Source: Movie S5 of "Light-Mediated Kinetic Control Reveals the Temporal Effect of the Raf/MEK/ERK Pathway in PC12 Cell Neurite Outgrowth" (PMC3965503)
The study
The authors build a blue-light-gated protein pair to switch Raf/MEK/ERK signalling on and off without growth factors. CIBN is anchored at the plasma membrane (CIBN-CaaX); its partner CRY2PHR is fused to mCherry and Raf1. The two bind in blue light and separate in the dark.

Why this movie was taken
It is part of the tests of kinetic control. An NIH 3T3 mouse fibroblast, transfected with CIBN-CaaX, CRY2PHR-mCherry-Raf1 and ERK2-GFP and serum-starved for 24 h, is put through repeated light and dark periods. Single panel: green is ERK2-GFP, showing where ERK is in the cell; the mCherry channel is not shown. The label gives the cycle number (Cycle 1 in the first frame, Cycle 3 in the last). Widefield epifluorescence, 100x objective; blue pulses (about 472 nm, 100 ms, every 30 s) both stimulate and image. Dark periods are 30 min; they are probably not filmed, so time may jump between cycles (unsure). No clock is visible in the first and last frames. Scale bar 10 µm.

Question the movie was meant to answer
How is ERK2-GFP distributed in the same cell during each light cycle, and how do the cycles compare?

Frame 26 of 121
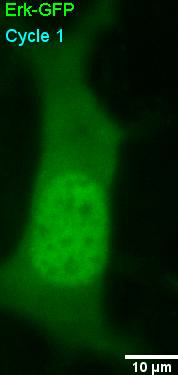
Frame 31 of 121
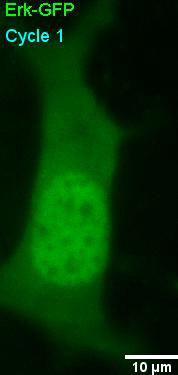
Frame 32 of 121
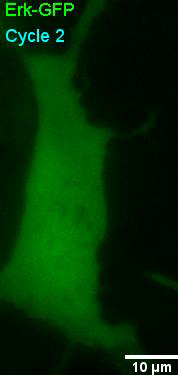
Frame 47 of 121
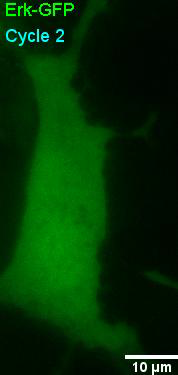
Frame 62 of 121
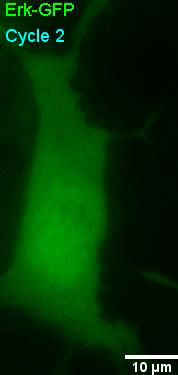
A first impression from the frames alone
ERK2 waits several minutes before re-entering the nucleus after a dark rest, then loads at close to the first-cycle pace. Seen: in Cycle 1 the nucleus is outlined by frame 11. In Cycle 2 the nuclear-to-cytoplasmic ratio stays near 1.2 until about frame 47-50 and then climbs. Cycle 3 also waits, while in focus. A lag followed by a nearly normal rise looks like a threshold upstream of the nuclear pores, not slower import. Inference: phosphatases induced by the first activation, feedback phosphorylation of Raf1, or slower CRY2PHR-Raf1 recruitment could hold the cascade below threshold. The mundane rival is that Cycle 1 had a head start from blue light used to find the cell, so that a lag is the normal response. Minutes assume 30 s per frame.

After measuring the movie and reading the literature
Repeat-light ERK delay is probably the normal delay
In one cell, a signalling protein (ERK2) waits before entering the nucleus in the second and third rounds of light but not in the first; the authors plot this, and because other cells in the study also wait at their first recorded light, the wait is probably normal and the first round the exception, though why is untested.

The decisive test is missing: no cell in these movies was filmed through repeated light after a start known to be dark, and the paper gives two frame intervals for this movie. What follows rests on one cell.

When blue light pulls Raf1 to the membrane, ERK2-GFP moves into the nucleus. In this fibroblast the nuclear/cytoplasmic ratio rises from the first frame of cycle 1, but stays flat for about 17 frames in cycle 2 and nearly flat for about 12 in cycle 3. Focus, blur and total-signal checks do not explain the flat phases. A refocus at frame 70 does distort the end of cycle 2. Loading after the wait matches cycle 1 only after normalisation; raw slopes are 20-54% lower.

Fig. 3D plots these same curves on an axis implying about 10 s per frame, so waits of about 2.8 and 2 min. Methods say 30 s, which would make them about 8.4 and 5.9 min.

Is the wait a memory of earlier activity? Probably not. At first recorded light, 3 of 4 nuclei in the other two light-driven movies also wait: about 1 min in both nuclei of Movie S2, possibly one cell, and about 2.6-4.4 min in one cell of Movie S3. The fourth depends on the cytoplasm region chosen. Ten-cell means show the same foot. So a wait seems normal, and cycle 1 is the exception. Blue light used to find or focus the GFP cell, with slow Raf1 release (half-life about 5 min), would explain it, but this is inference; the Methods do not record it.

Several results go against this reading. Cycle 1 matches cycle 3 entered 13-14 frames late, but a curve with no lag fits nearly as well, so truncation is not shown. In pulses, 17 and 12 exceed most other first-light values, and at 30 s per frame the waits would exceed all robust ones. Movie S2's nuclei rise in one unexplained step. The EGF movie could not serve as a lag control.

A refractory cascade therefore stays possible, at about 20%. ERK refractoriness after growth-factor pulses is published, with a near-full second peak after 20 min (PMC4670727), and CRY2-driven ERK repeats at full amplitude (PMC9189677). The lag here shortens from cycle 2 to cycle 3, against accumulating desensitisation. Whether any threshold lies upstream of the nuclear pores cannot be told without a Raf or ERK activity channel.

The lag is already plotted. What is left is a caution about treating cycle 1 of Fig. 3D as an unprimed response.

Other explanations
1) Refractory memory: feedback on Raf1 or induced phosphatases delays cycles 2 and 3. About 20%. For: no lag then lag in the same cell; ERK refractoriness is published; much stronger if frames are 30 s apart. Against: first-light lags in 3 of 4 other nuclei and the 10-cell means; lag shortens from 17 to 12 frames. Neither feedback nor phosphatase measured.
2) Cycle 1 was genuinely primed in this cell (high basal ERK tone, incomplete starvation). About 10%. Same pixels; start ratios not comparable because focus differs and the two boxes disagree in sign.
3) Different light dose or frame interval in cycle 1. About 4%. Fig. 3D implies about 10.0, 9.5 and 8.6 s per frame (third from a truncated curve read by eye): too similar to make a lag; dose untested.
4) Defocus or bleaching making the flat phase: about 1%.
'Threshold upstream of the pores, not slower import' is untested: no Raf, MEK or ERK activity channel in this movie.

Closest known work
Nearest: PMC3965503 (source; figures and passages opened): same cell, same curves, lag plotted without comment found. 
PMC4670727 (passages opened): PC12, paired growth-factor pulses; second ERK peak lower after a 10 min pause, similar after 20 min; short ERK-to-Raf feedback and hours-scale DUSP feedback modelled. Differs: receptor input, amplitude rather than onset lag in the passages read.
PMC9189677 (passages opened): CRY2-based optoFGFR, repeated light at 10-20 min gives synchronous transients of identical maximal amplitude; CRY2 half-life 5 min. Differs: FGFR input, KTR reporter.
PMC6451410, PMC4023404, PMC4833326, passages opened: EGF pulse trains with about 1 h relaxation; translocation versus activity delay; later Raf optogenetics. None of the passages read reports repeat-cycle entry lag.
Left as new: only a reading of Fig. 3D, that cycle 1 may not be an unprimed response.

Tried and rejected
Defocus, bleaching as cause of lag: rejected. Overlay of cycle 1 on shifted cycle 3 as proof of a cut-off start: withdrawn, because a no-lag exponential fits nearly as well. S2 as two independent cells with one shared cytoplasm box: replaced by separate boxes; counted as two nuclei, possibly one cell. S3 left cell as a clean lag case: withdrawn (onset -1.2 to 6.5 min by box). S4 as lag control: withdrawn. Counting pulses instead of minutes: Fig. S2's 2-s train needs about 40 pulses, so pulse number alone does not set the lag. Comparing start ratios between cycles: dropped (focus). Six literature searches surfaced no paper on repeat-cycle entry lag; coverage limited.

